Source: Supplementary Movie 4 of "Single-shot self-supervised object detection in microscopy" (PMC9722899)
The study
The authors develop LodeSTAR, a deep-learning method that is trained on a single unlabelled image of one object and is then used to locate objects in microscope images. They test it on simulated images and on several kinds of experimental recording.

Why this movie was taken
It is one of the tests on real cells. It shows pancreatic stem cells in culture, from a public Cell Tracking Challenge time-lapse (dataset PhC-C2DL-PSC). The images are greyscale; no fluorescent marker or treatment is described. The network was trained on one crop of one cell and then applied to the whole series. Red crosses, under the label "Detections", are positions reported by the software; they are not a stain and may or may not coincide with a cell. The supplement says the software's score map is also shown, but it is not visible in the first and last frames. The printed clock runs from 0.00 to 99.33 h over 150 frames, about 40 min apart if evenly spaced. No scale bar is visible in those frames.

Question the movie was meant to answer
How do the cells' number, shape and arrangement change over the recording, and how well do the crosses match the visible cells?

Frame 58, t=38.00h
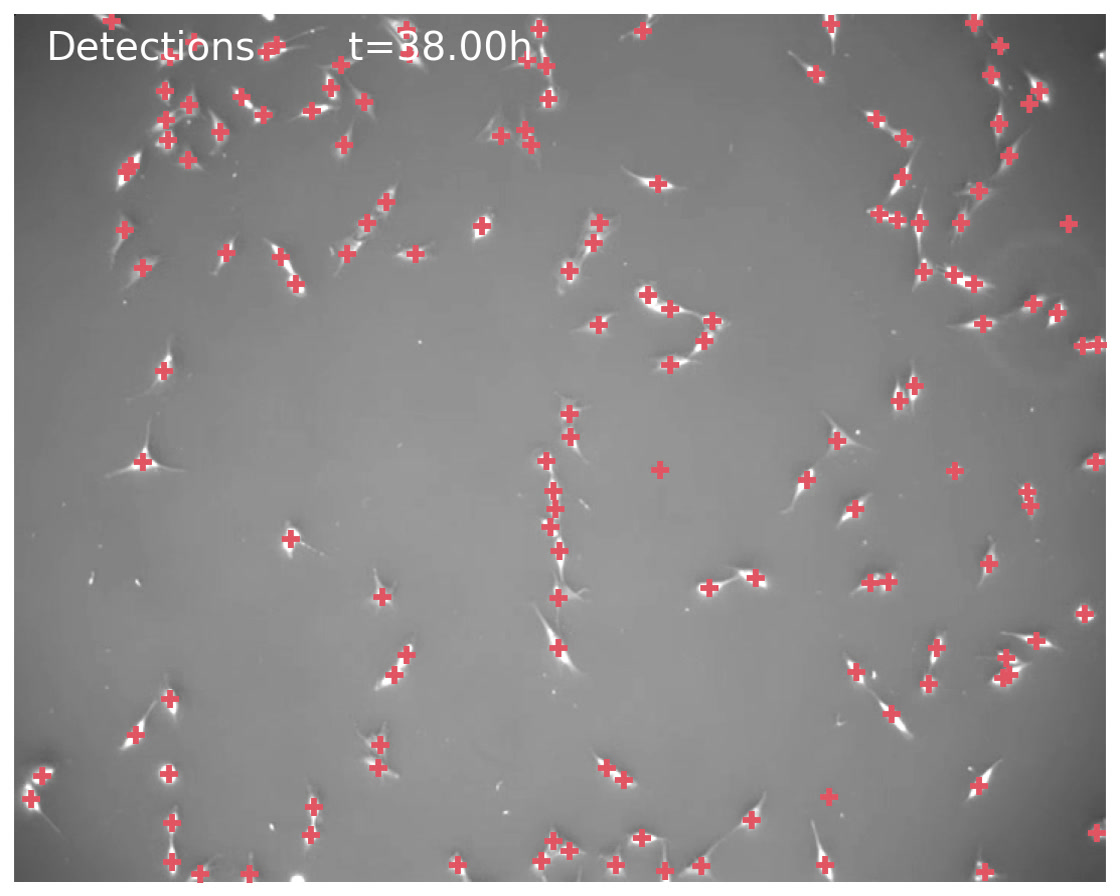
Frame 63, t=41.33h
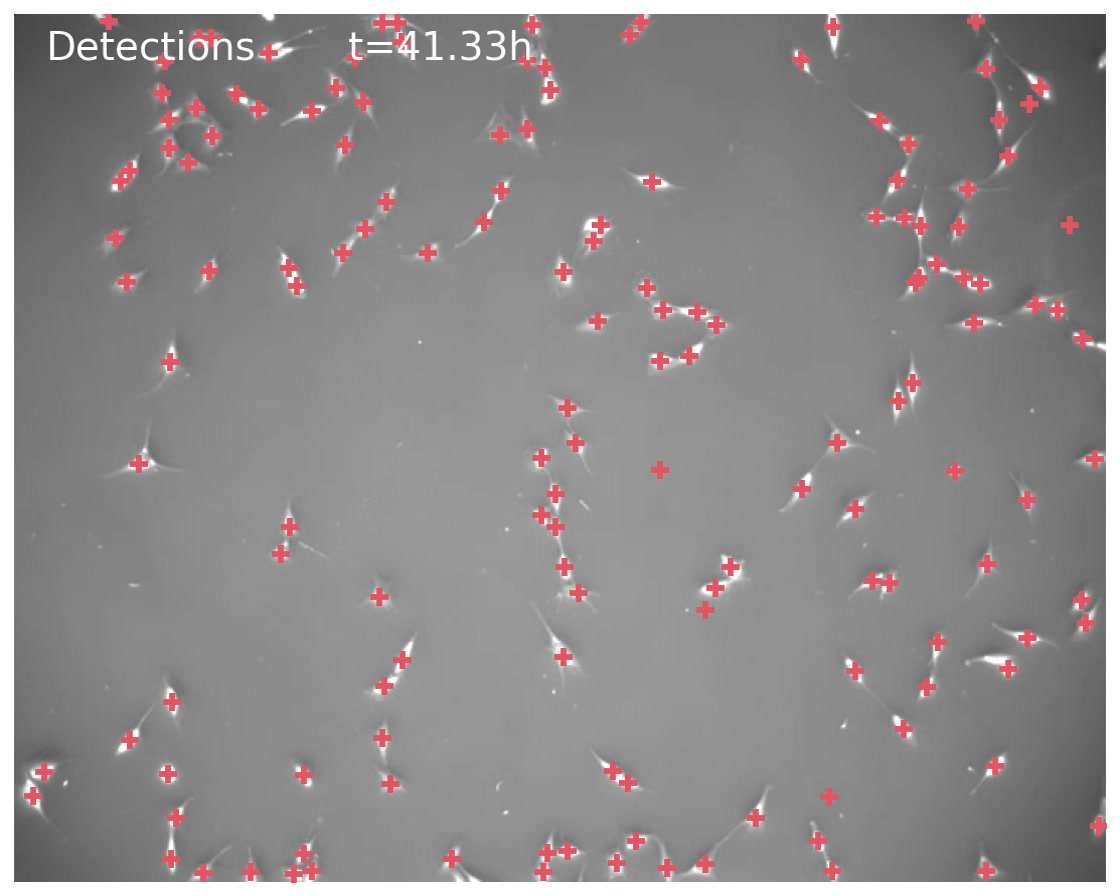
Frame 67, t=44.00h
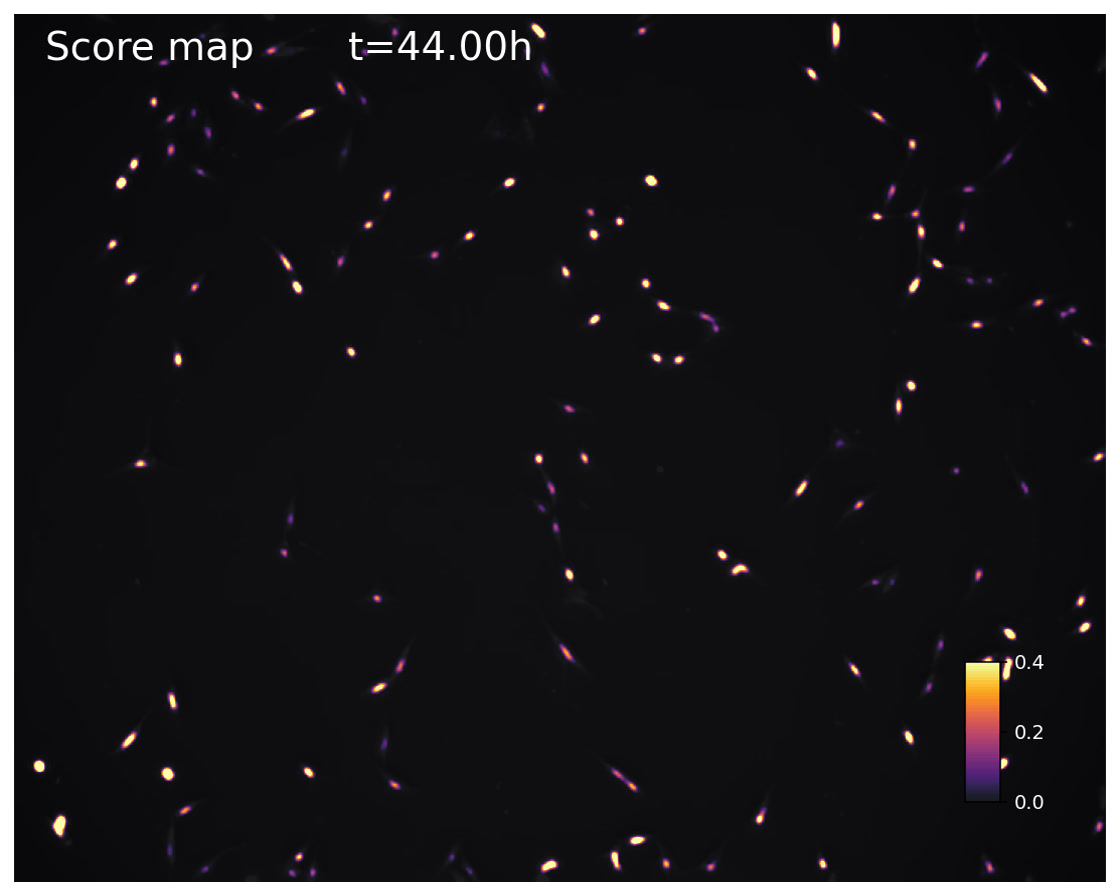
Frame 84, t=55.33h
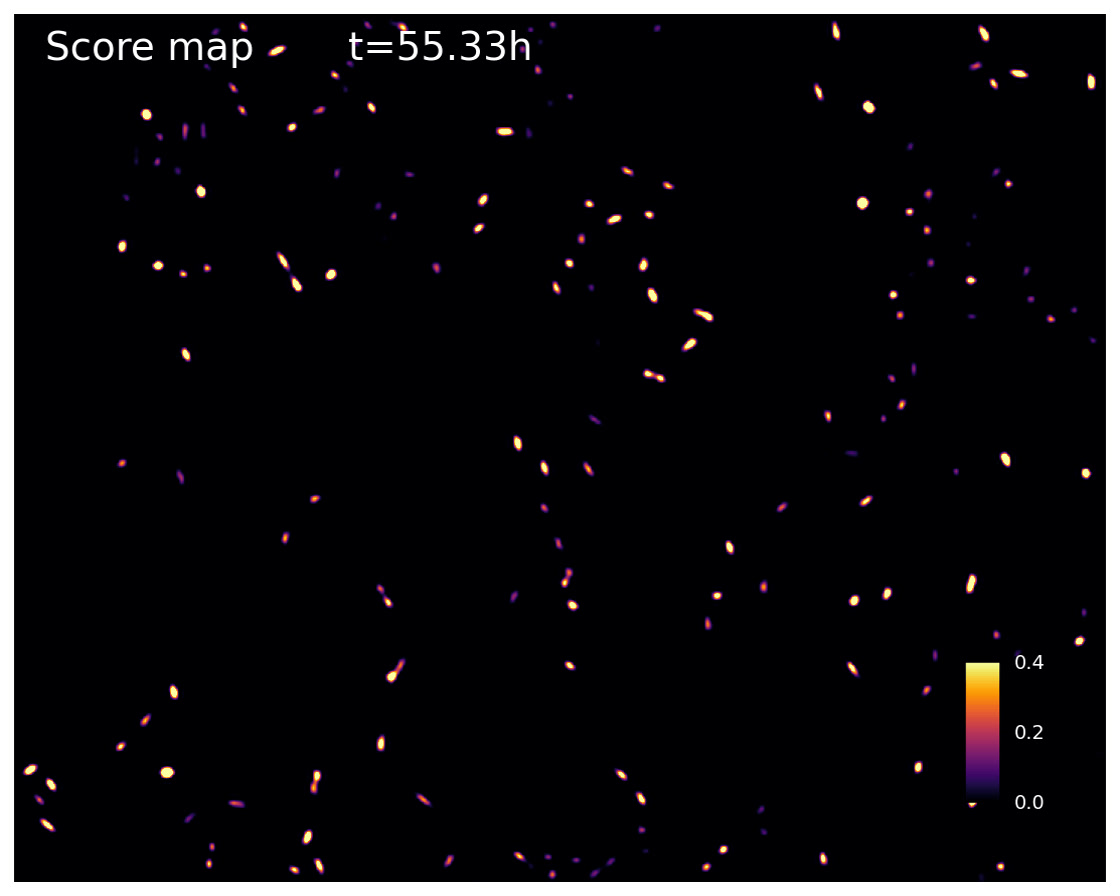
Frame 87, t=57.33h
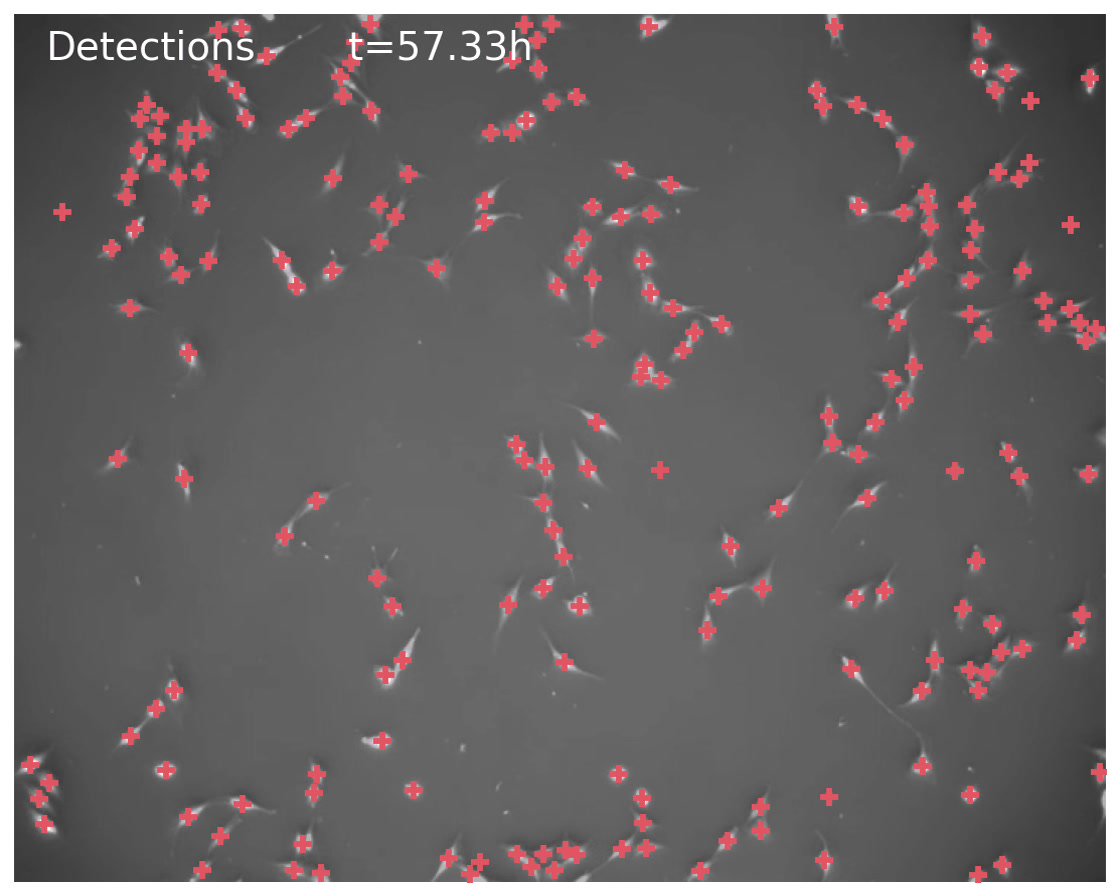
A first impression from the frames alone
A process kept through mitosis seems to guide a daughter in two successive generations. Seen: at 30.67 h the mother is rounded but still carries a long thin process. By 34.00 h two bodies lie on the line of that process. The lower one then moves away on a drawn-out thread. It divides at about 62.00 h with the thread still attached, and by 64.67-68.00 h a body lies on the thread near the upper cell. Established: rounding usually leaves only retraction fibres, although some cell types, such as radial glia, keep a process through division. Inference: one daughter inherits the process as a ready-made track, so polarity and direction of travel pass through mitosis. Two events in one lineage make chance less likely but do not exclude it.

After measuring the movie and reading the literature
Daughter cells re-use the mother's slender arm
In this one culture movie, daughters of elongated cells usually lined up along the mother's old long axis (13 of 17 divisions), and in one family a daughter first refilled the track of its mother's long arm and, a generation later, another slid back along a thin thread; this looks like ordinary memory of the mother's shape, not an inherited direction of travel.

What cannot be settled comes first: nothing is labelled or cut, so what the strands are made of, who owns them and whether they cause anything is untested. The key prediction of the first reader's idea, that direction of travel passes through division, could be tested and came out against it.

Spindle-shaped pancreatic stem cells here are often drawn out into a long thin arm. In one family that arm seemed to survive division and lead a daughter, twice. What was seen is real. In the first division the mother rounds at frame 47 with its arm visible; at frame 48 the arm fades almost to background, leaving a blob near its tip; by frames 49-51 one daughter has filled the same line to the same end point. It then edges outward, paying out a thread to its sister, and both can be followed through the black score-map section. The lower cell divides at frame 94 with the thread attached, and the daughter next to it slides back at 18.6 px/h, on the thread within about 2.5 px in frames 97-100, to its aunt. That return is a single event.

Direction is not inherited. The first mother was almost still, and the second daughter ran 169 degrees against its mother's net path. In 17 elongated divisions outside this family the daughter on the arm side out-travelled its sister in only 9.

Axis is remembered. In 13 of those 17 the daughters lay within 30 degrees of the mother's long axis (median 14 degrees, shuffled pairs 40, p=0.002). No arm was detected just before the split in 15 of the 17, and 13 of these still aligned; the two with a detected arm did worse. Counter-examples exist, including one cell with visible thin fibres whose daughter left at 130 degrees. Events were chosen by eye, unblinded, and the arm measure misses the oblique thread of the second division.

The simplest reading is that rounding cells leave adhesive strands along their old shape, divide along them and spread back along them, as shown in MCF10A and HeLa cells. The thinning to a beaded fibre and refilling closely resembles radial glia. That these strands are retraction fibres is inference.

What is left as new is the fast return along an older thread, which may be a pull by a taut thread as much as guidance. The aunt divides at about the same time, which muddles the last frames. The source paper uses the cells only as a detection test. I rate this a new case of a known kind, of modest interest.

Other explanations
1) One daughter inherits a truly retained process (radial-glia-like or isomorphic division). For: unbroken thread in division 2; process visible at f47. Against: near-disappearance at f48; bodies round; 13/15 align with none detected. It could be an extreme of the main explanation. 15% as a distinct mechanism.
2) Division 2 is a pull by a taut thread, perhaps the aunt cell's. For: the thread straightens and the rounding body shifts toward it at f93, then runs to the aunt at 18.6 px/h; the aunt tapers into the thread. Against: ownership not visible; the daughter keeps a trailing tail. About 40% for that single event; compatible with the main explanation.
3) Direction of travel is inherited. Tested and came out against: mother 1 nearly still, daughter 2 went 169 deg against its mother's path; the process-side daughter out-travels its sister in only 9 of 17. Under 5%.
4) Another cell or tracking error. Against: full-rate tracks in checks. Under 3%.
5) Chance. Against: permutation p=0.002; the unblinded choice of events remains a weakness. Under 5%.

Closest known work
Nearest: PMC7614879 (passages read). Retraction fibres give memory of interphase shape and daughters respread along them into the mother's footprint. Same principle; differs in cell type (MCF10A) and has no long process or return along an old thread in the passages read.
PMC4910015 (read): division axis predicted in HeLa by edge distance, 65.5% within 30 deg for elongated cells; here 13/17. Not about daughter travel.
PMC5290330 (read): radial glia keep a basal fibre that thins to nearly undetectable with varicosities and is inherited; very like f47-51, other tissue. Neuroepithelial cells retract it.
PMC7619237 (read): isomorphic mitosis with unretracted protrusions in endothelial and other mesenchymal-like cells; ours mostly round.
PMC7467727 (read): outer radial glia jump along the fibre before dividing; here the move is after.
PMC10553821 (read): newborn mesenchymal cells move fast for 3 h; no process described in passages read.
PMC3210784 (read): pancreatic stem cell time-lapse tracking, apparently the same kind of data; rounding at mitosis and sibling lifetimes, migration analysis expressly left out.
Left as new: one full-rate example, in cultured pancreatic stem cells, of a daughter returning to its aunt along a thread left by the previous division.

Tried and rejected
First split finder mixed splits with detector flicker and missed division 2; replaced by a relaxed finder plus visual choice. A guessed straight thread gave offsets of 7-17 px; tracing the real ridge gave about 2.5 px or less for f97-100. My first, by-eye list of process-free mothers (12/15 within 30 deg) was replaced by an objective contrast measure (13/15); that measure misses the oblique thread of division 2. The permutation p=0.00015 for daughter direction in a check is not used, because the process-side daughter was chosen by its position and the shuffle did not repeat that choice. The prediction that the process-side daughter travels farther failed (9/17). Score-map frames cannot show processes, so divisions there were not scored. The aunt's division (f101) was left out because three bodies overlap. No splice or jump near the two divisions.

